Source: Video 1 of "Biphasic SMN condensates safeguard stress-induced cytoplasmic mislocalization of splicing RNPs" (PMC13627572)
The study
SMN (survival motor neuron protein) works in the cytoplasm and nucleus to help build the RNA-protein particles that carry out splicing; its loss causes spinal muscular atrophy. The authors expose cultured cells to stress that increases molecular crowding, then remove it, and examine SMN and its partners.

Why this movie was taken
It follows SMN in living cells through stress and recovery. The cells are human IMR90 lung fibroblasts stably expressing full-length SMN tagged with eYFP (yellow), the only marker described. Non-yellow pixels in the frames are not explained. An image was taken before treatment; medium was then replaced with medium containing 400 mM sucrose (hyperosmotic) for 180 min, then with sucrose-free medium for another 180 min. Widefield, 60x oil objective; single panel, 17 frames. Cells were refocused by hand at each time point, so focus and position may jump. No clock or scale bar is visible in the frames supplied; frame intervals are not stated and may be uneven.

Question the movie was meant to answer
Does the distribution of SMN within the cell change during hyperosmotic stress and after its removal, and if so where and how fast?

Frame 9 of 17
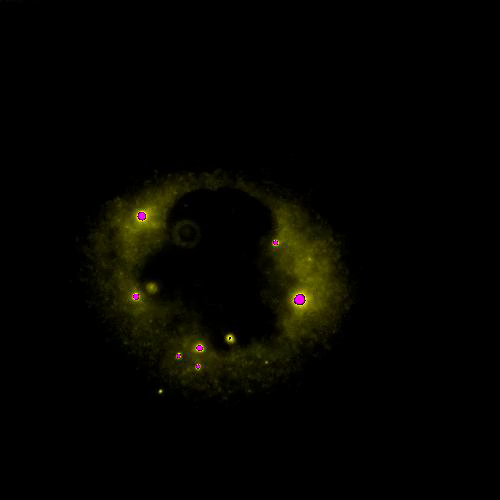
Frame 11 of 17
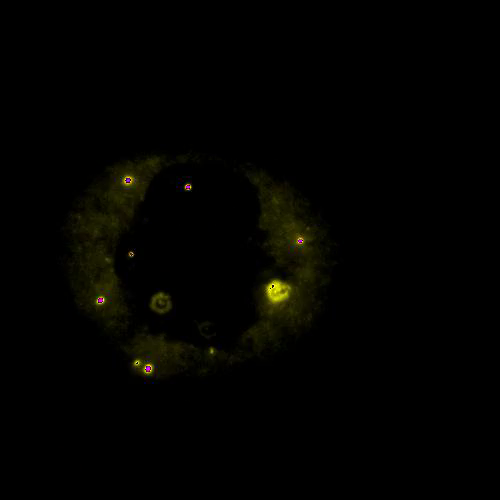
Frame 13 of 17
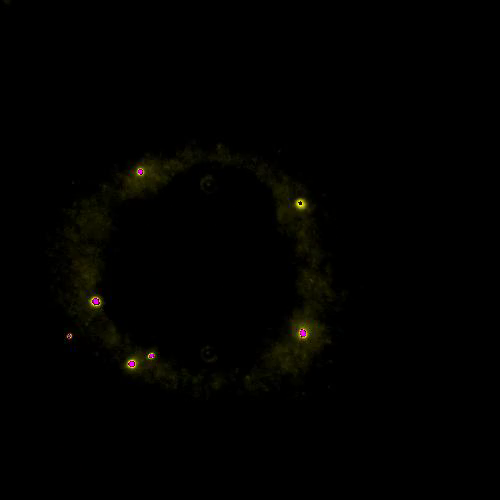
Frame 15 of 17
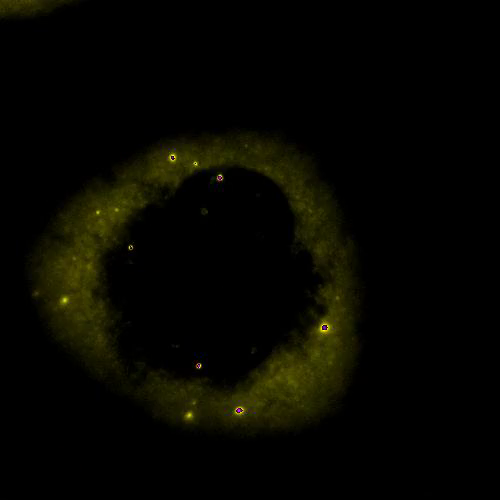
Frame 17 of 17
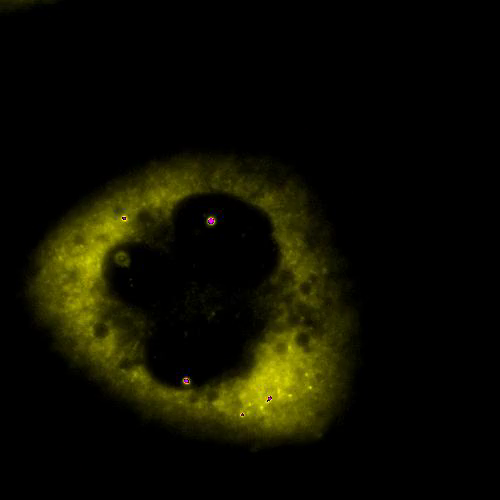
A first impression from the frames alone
Recovery lags: large SMN granules outlast the apparent re-expansion of the nucleus. Seen: the SMN-poor central area enlarges from frame 10, but compact bright granules remain through frame 14, and the haze is dimmest around frames 12-13 before rising strongly in frames 14-17. Inference: condensation and dissolution follow different paths (hysteresis), perhaps because the granules mature, hold SMN through RNA or Gemin binding, or need active disassembly. Washout is not marked, so the lag cannot be given in minutes.

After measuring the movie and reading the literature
A few SMN droplets persist as cell re-expands
In one cell put under sugar-induced osmotic stress and then released, the few SMN droplets left at greatest shrinkage persisted while the dark centre of the cell almost doubled in area and faded only later; the authors already report slow dissolution, and most droplet signal had gone before re-expansion began.

SMN gathers into droplets when cells are compressed by sucrose; the question is whether the droplets go away in step with the cell's return to size. The decisive test, a marked washout with volume measurement, cannot be run on this file, and everything below is one cell.

Seen: the SMN-poor centre is smallest at frame 9 and 1.93 times larger by frame 13. The droplets move apart too: a polygon through five of them grows 1.55-fold, 1.33 to 1.70 when any one is dropped, and 9 of 10 pair distances increase. Meanwhile droplet signal changes little by one measure (0.85-1.05 of frame 9), but falls 21% by fixed apertures and 32% by area at a low cut-off. It then decays to about a tenth by frame 17. So persistence relative to projected size holds, while a strict plateau does not.

Two findings go against the original account. Half to two thirds of the droplet signal is lost between frames 7 and 9, while the centre still shrinks. And at equal outline, recovery frames hold less droplet signal than stress frames in 8 of 8 comparisons, 2.9 to 31 times less, so droplets are not more abundant on the way back. What outlasts re-expansion is a remnant of six to nine objects.

The haze minimum at frame 13 is there as displayed, but not readable as SMN release. The cell's displayed signal then rises 7.4-fold, far more than droplets lose, in images clipped to black with over-range droplet cores and manual refocusing.

Inferred: the droplets dissolve more slowly than water re-enters, about 60% likely here. If washout fell at the abrupt size step between frames 13 and 14, the lag vanishes (about 25%). If it fell before frame 9, loss came first (about 15%); fixed cells at 180 minutes of stress carry many more droplets than this cell does at frame 9. Untested: maturation, RNA or Gemin binding, active disassembly. The centre is not a nuclear marker.

The source paper already says large condensates dissolve gradually, calls the process kinetically asymmetric, gives hours rather than minutes and proposes rate-limiting UsnRNP handling; supplements show SMN spots 20 minutes into recovery. It does not, in the text read, compare this with cell size. Figs 1 and 2 could not be displayed. The other movie lacks recovery. Osmotic proteasome foci, by contrast, mostly vanish within 30 minutes as shape returns. What is left as new is a size comparison in one cell.

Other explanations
1. Washout falls at f13-14 (outline +32%, another cell enters the field) and f10-13 is volume adaptation in sucrose or a focus change. Granules then decline promptly and the claimed lag disappears. About 25%. For: abrupt size step coincides with the start of faster granule loss (95.6k to 59.0k). Against: smooth centre growth from f10.
2. Washout falls before f9, so granule loss f7-9 PRECEDES re-expansion and the order is the reverse. About 15%. For: haze rises 34 to 51 over f6-8 as granules fall; fixed cells at 180 min stress in S1-S3 show many granules or needles, this cell only 6-8 at f9-10. Against: the outline is still near its minimum at f8-9; fixed cells show endogenous SMN, not this eYFP line.
Mechanisms if the lag is real, none tested here:
3. Plain slow dissolution of coalesced drops. For: 97 objects at f2 to 8 at f9. Against: hours seem long for diffusion (established knowledge). About 40%.
4. Regulated disassembly tied to UsnRNP handling, the authors' view. About 45%.
5. Display, bleach correction or focus causes most of the haze dip and rebound: about 65%. As the cause of granule persistence: about 15%, since objects persist at four cut-offs.
6. Centre growth is cytoplasm thinning or nuclear flattening, not volume: about 40%, not separable in one plane. S3 shows indented, compact nuclei in stress, so nuclear reshaping is plausible.
7. Bleaching explains f7-9 loss: not alone, because haze rises then.

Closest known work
Nearest: PMC13627572 (source, opened): same construct, same stress, same slow and asymmetric dissolution. Left over: only the comparison with projected cell size and the early f7-9 loss, each in n = 1 cell.
PMC8467775 (opened in part): osmotic proteasome foci mostly gone in under 30 min after washout as cell shape returned; cells with foci 77.9% to 9.3% at 2 h. Same washout logic, but nuclear, different protein and stress (NaCl), and dissolution accompanies shape recovery.
PMC7948973 (opened in part): review; condensation in about 10 s and rapid reversal on restoring tonicity; general mention of maturation.
PMC12262303 (opened in part): DCP1A condensate mobility under hyperosmotic stress; no recovery delay in the passages read.
PMC7502480: could not be opened. PMC8008963 and PMC12642510: search results only.

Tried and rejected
Tests the claim needs but that cannot be run: marked washout, 3D volume, nuclear marker, FRAP, second cell through recovery (neighbours leave the field).
Tests that came out against: fixed-aperture granule sum falls 21% f10-13; equal-size comparison has less granule signal on recovery in 8 of 8 frames; low-cut-off granule area falls 32%.
Dividing granule signal by haze makes a peak at f13 (1444 at f9 to 4059), but this comes from the dim haze and is not used as evidence.
Fixed-threshold ring segmentation failed in f5 and f10-13. No duplicated frames. Top-left neighbour falls 21, 15, 6 over f15-17 while the main cell rises, arguing against a global gain change, but it is an edge patch. The sharpness metric was too coarsely printed to use, so focus is judged by eye only. Granule dissolution as source of the haze refill: not supported in displayed units, with saturation as caveat.

